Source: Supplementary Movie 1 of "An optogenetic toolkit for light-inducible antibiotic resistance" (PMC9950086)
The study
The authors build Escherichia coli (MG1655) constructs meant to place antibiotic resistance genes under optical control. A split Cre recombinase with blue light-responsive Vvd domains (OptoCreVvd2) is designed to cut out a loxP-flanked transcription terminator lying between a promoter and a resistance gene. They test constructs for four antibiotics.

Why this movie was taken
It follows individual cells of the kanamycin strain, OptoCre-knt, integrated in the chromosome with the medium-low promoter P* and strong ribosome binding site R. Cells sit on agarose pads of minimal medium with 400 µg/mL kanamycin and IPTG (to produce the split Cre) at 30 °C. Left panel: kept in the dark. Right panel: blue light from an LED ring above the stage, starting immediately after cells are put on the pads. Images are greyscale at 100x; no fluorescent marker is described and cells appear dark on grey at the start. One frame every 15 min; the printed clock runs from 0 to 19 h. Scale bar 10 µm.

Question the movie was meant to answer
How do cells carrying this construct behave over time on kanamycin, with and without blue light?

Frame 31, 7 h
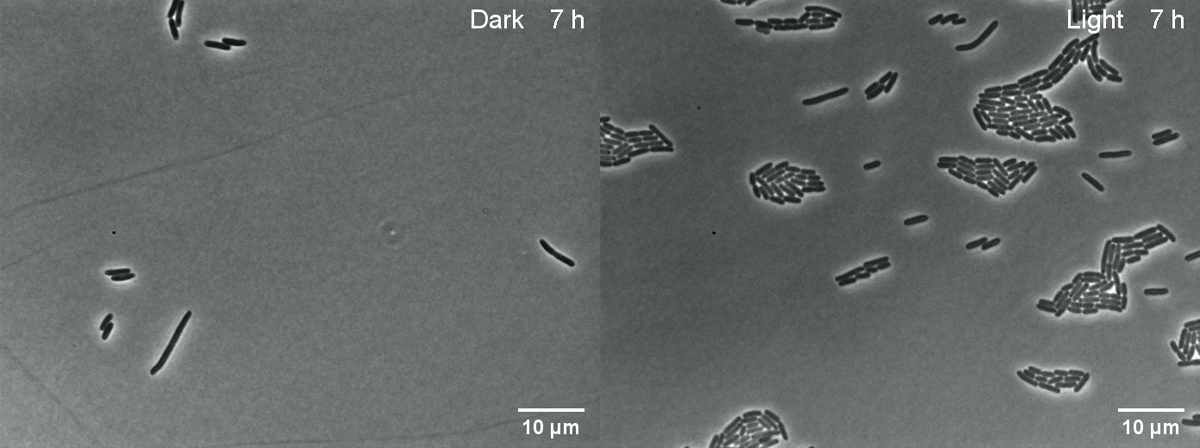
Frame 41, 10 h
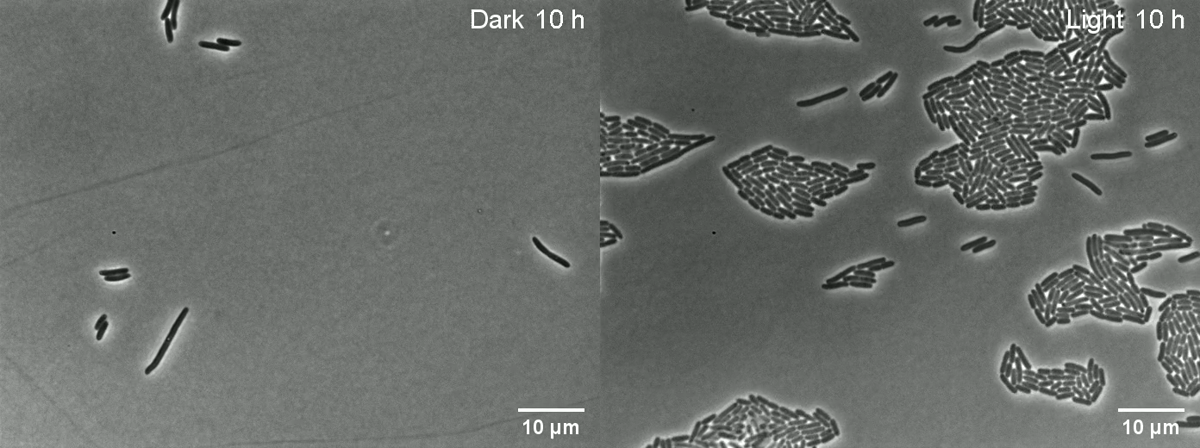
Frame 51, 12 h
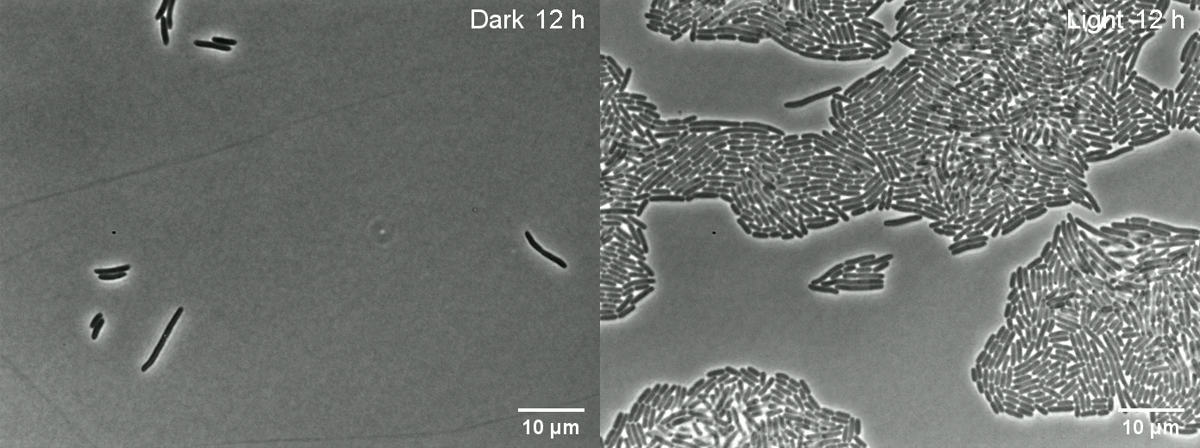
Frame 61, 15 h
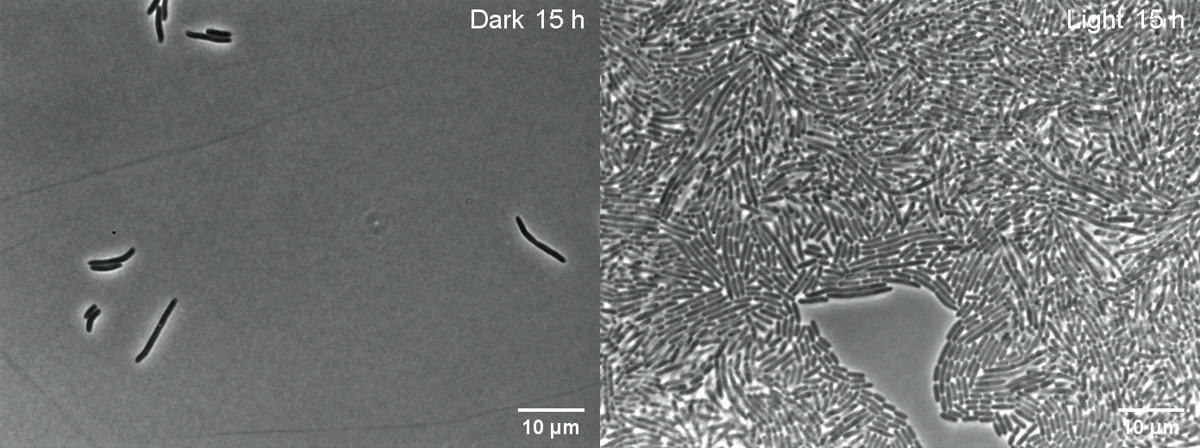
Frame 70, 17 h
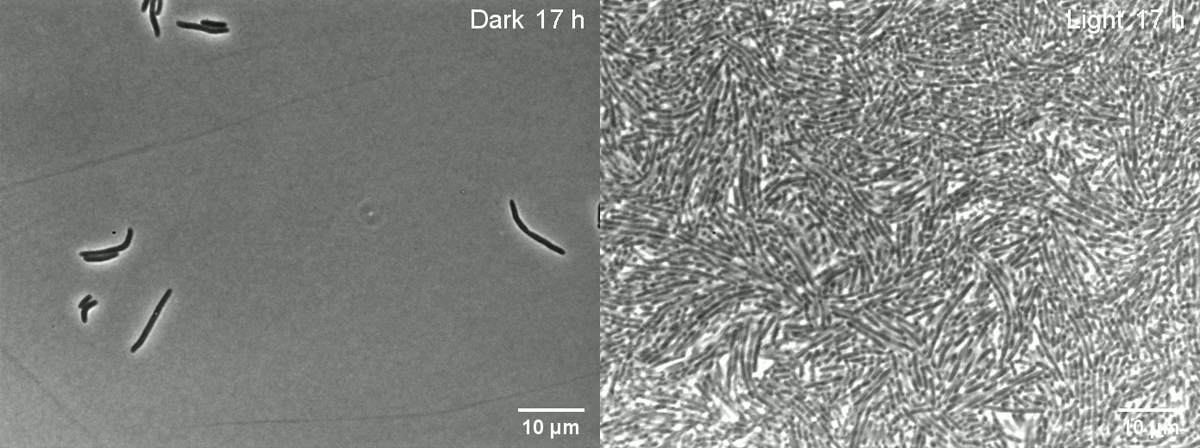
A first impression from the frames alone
Stalled lit cells resume elongation hours before most dark cells do. Seen: the diagonal rod, the curved rod and the pair at the lit right side are nearly static for the first 5-6 h, then several lengthen over about 7-12 h while colonies approach. In the dark, the left pair changes little until about 12 h and then its longer member extends strongly to 19 h. Inference: the shared lit timing suggests a common cause, such as local kanamycin removal by resistant neighbours or slow light-driven Knt build-up. The later dark rise suggests slow drug loss, adaptation or leaky knt. The notes record elongation in both panels but not this offset.

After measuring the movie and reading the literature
Lit stalled bacteria lengthen sooner, not in step
In one kanamycin movie, 10 of 11 bacteria or small groups that founded no colony were lengthening by about 7 hours under blue light against 2 of 6 in the dark, but the lit timing was scattered, single rods alone did not show the difference, closeness to colonies did not clearly matter, and the cause was not tested.

What cannot be tested comes first. The movie has no marker for excision or resistance enzyme, no Cre-free strain and one field per condition. Causes below are inference.

On kanamycin, lit cells with the light-switched resistance gene mostly founded colonies and dark cells did not. The question was whether the remaining lit cells resume lengthening hours before dark ones, in step. I followed 11 lit and six dark objects.

Two results cut against it. Single rods alone show no difference in onset: six of seven lit, two of two dark, p=0.78, though two dark rods are few. And lit onsets are scattered, from under 3 h to over 7 h. The named diagonal and curved rods hardly stalled.

What survives is a weaker difference over the whole set. By 7.25 h, ten of eleven lit and two of six dark objects were in sustained growth. The censored test separates the groups at one of three thresholds (p=0.10, 0.0135, 0.057). At 8-10 h lit objects grew at 0.080 per hour (n=9) and dark at 0.027 (n=6), p=0.0016, and two other segmentation cut-offs agree. Five other windows show no significant difference. One dark rod outgrew every tracked lit object after 2.5 h, then stopped.

Neighbours clearing the drug is unlikely. Distance to a colony did not predict growth significantly, although the sign was always in that direction. A rod changed little within micrometres of a colony. Dark objects sped up with no colony in view. Aminoglycoside-modifying enzymes did not protect neighbours in pneumococcus.

I favour, at about even odds, each cell reaching enough of its own enzyme: early by light, later through basal expression, which the paper documents. A measurement against this is that four of six dark objects turn upward at about 10-11 h, three of them robustly to the fitting range. That looks shared, and adaptation or a pad-wide change would explain it as well. Restored growth without a resistance gene is known under chloramphenicol.

I opened Figs 2 and 5, Supplementary Figs 4 and 5, and the text. The authors report the light/dark recovery gap by division and late first divisions; I found no measurement of elongation in non-dividers. Slow cells that escape or arrest are known for tetracycline (PMC10988634). Movie 2 shows late speeding-up in at least 4 of 28 lit objects, with 10 of 13 dark never growing; another drug, so not a replicate.

Verdict: a modest, partly expected difference in one field pair, cause open. A kanamycin pad with the Cre-free strain would test the late dark rise.

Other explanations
1. Shared slow change in the dark pad or cells: physiological adaptation, partial loss of active drug, or pad drying or temperature (0.22). For: the near-common dark break above. Against loss by the cells: the dark pad holds few cells, and halving the drug even in the lit pad needs about 1.7e5 molecules per cell per second (assumed 1 mm pad and 500 cells). Not tested: adaptation, spontaneous drug loss, temperature.
2. Differences between the two fields, cell number, starting state or selection of survivors (0.12). For: one field each, 6 dark objects, single rods do not separate; the lit set leaves out the early recoverers.
3. Dark-state or imaging-light Cre activity (0.10). Cells are imaged every 15 min. The sequencing that found no recombination used a cat strain without Cre, so this is open.
4. Local kanamycin removal by resistant neighbours in the light (0.05). Against: distance to a colony does not predict rate significantly (rho -0.21, -0.28, -0.57; p=0.54, 0.40, 0.11; n=11, 11, 9); rod F changes little within 5 to 1.5 um of a colony; dark objects speed up with no colony in view; the sink estimate is about 1.7e8 molecules per cell per second (assumed values); aphA1 and aacC1 did not protect neighbours in pneumococcus. In its favour: rho is negative in all three windows, and a late effect is not excluded.
5. Segmentation or focus artefact (0.01): three cut-offs agree.

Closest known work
PMC10988634 (opened, passages) is nearest: tet-resistant E. coli split into recovered, slow 'moribund' and arrested cells, slow ones escaping or arresting as resistance protein does or does not build up. Same pattern; differs in drug, efflux mechanism and regulation.
PMC9950086 (source, opened): same cells; recovery difference by division only.
PMC9090333 (opened, passages): about 37% of cells that lost cat restore growth under chloramphenicol without it. Supports adaptation as a rival; opposite genetic direction.
PMC5189934 (opened, passages): cat cells let susceptible pneumococci regrow, aphA1 and aacC1 cells do not. Other species and enzymes.
PMC10953537 (opened, passages): slow and fast resistant E. coli coexist and interconvert under chloramphenicol; no light switch.
PMC6181935 (abstract only): neighbours with efflux pumps alter growth.
Left as new: only onset and rate measurements of non-dividing OptoCre-knt cells on kanamycin in one field per condition.

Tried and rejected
Shared lit onset: rejected (2.75-7.25 h). Distance to colony: not significant in three windows. Onset tests in checks counted cells lost at contact as never resuming, which biases against the lit group; replaced by a censored permutation log-rank test. Earlier statement that no onset criterion separates the groups is withdrawn: one of three does (p=0.0135, uncorrected). A two-line fit can place a break near mid-range in any smooth curve, so fit range was varied: d1, d2 and d5 stable; d4 not, and a smooth curve fits d4 better over shorter ranges; d6 fits at 4.75 h and is cut by the frame edge. Colony distances in a check were unstable and were replaced. Movie 2 tracking failed on a plotting bug and was rerun; its group p values include colony formers and are not used. PMC4808222 was searched for kanamycin and gave no match. Ten literature searches found no matching study; that is not proof of absence.

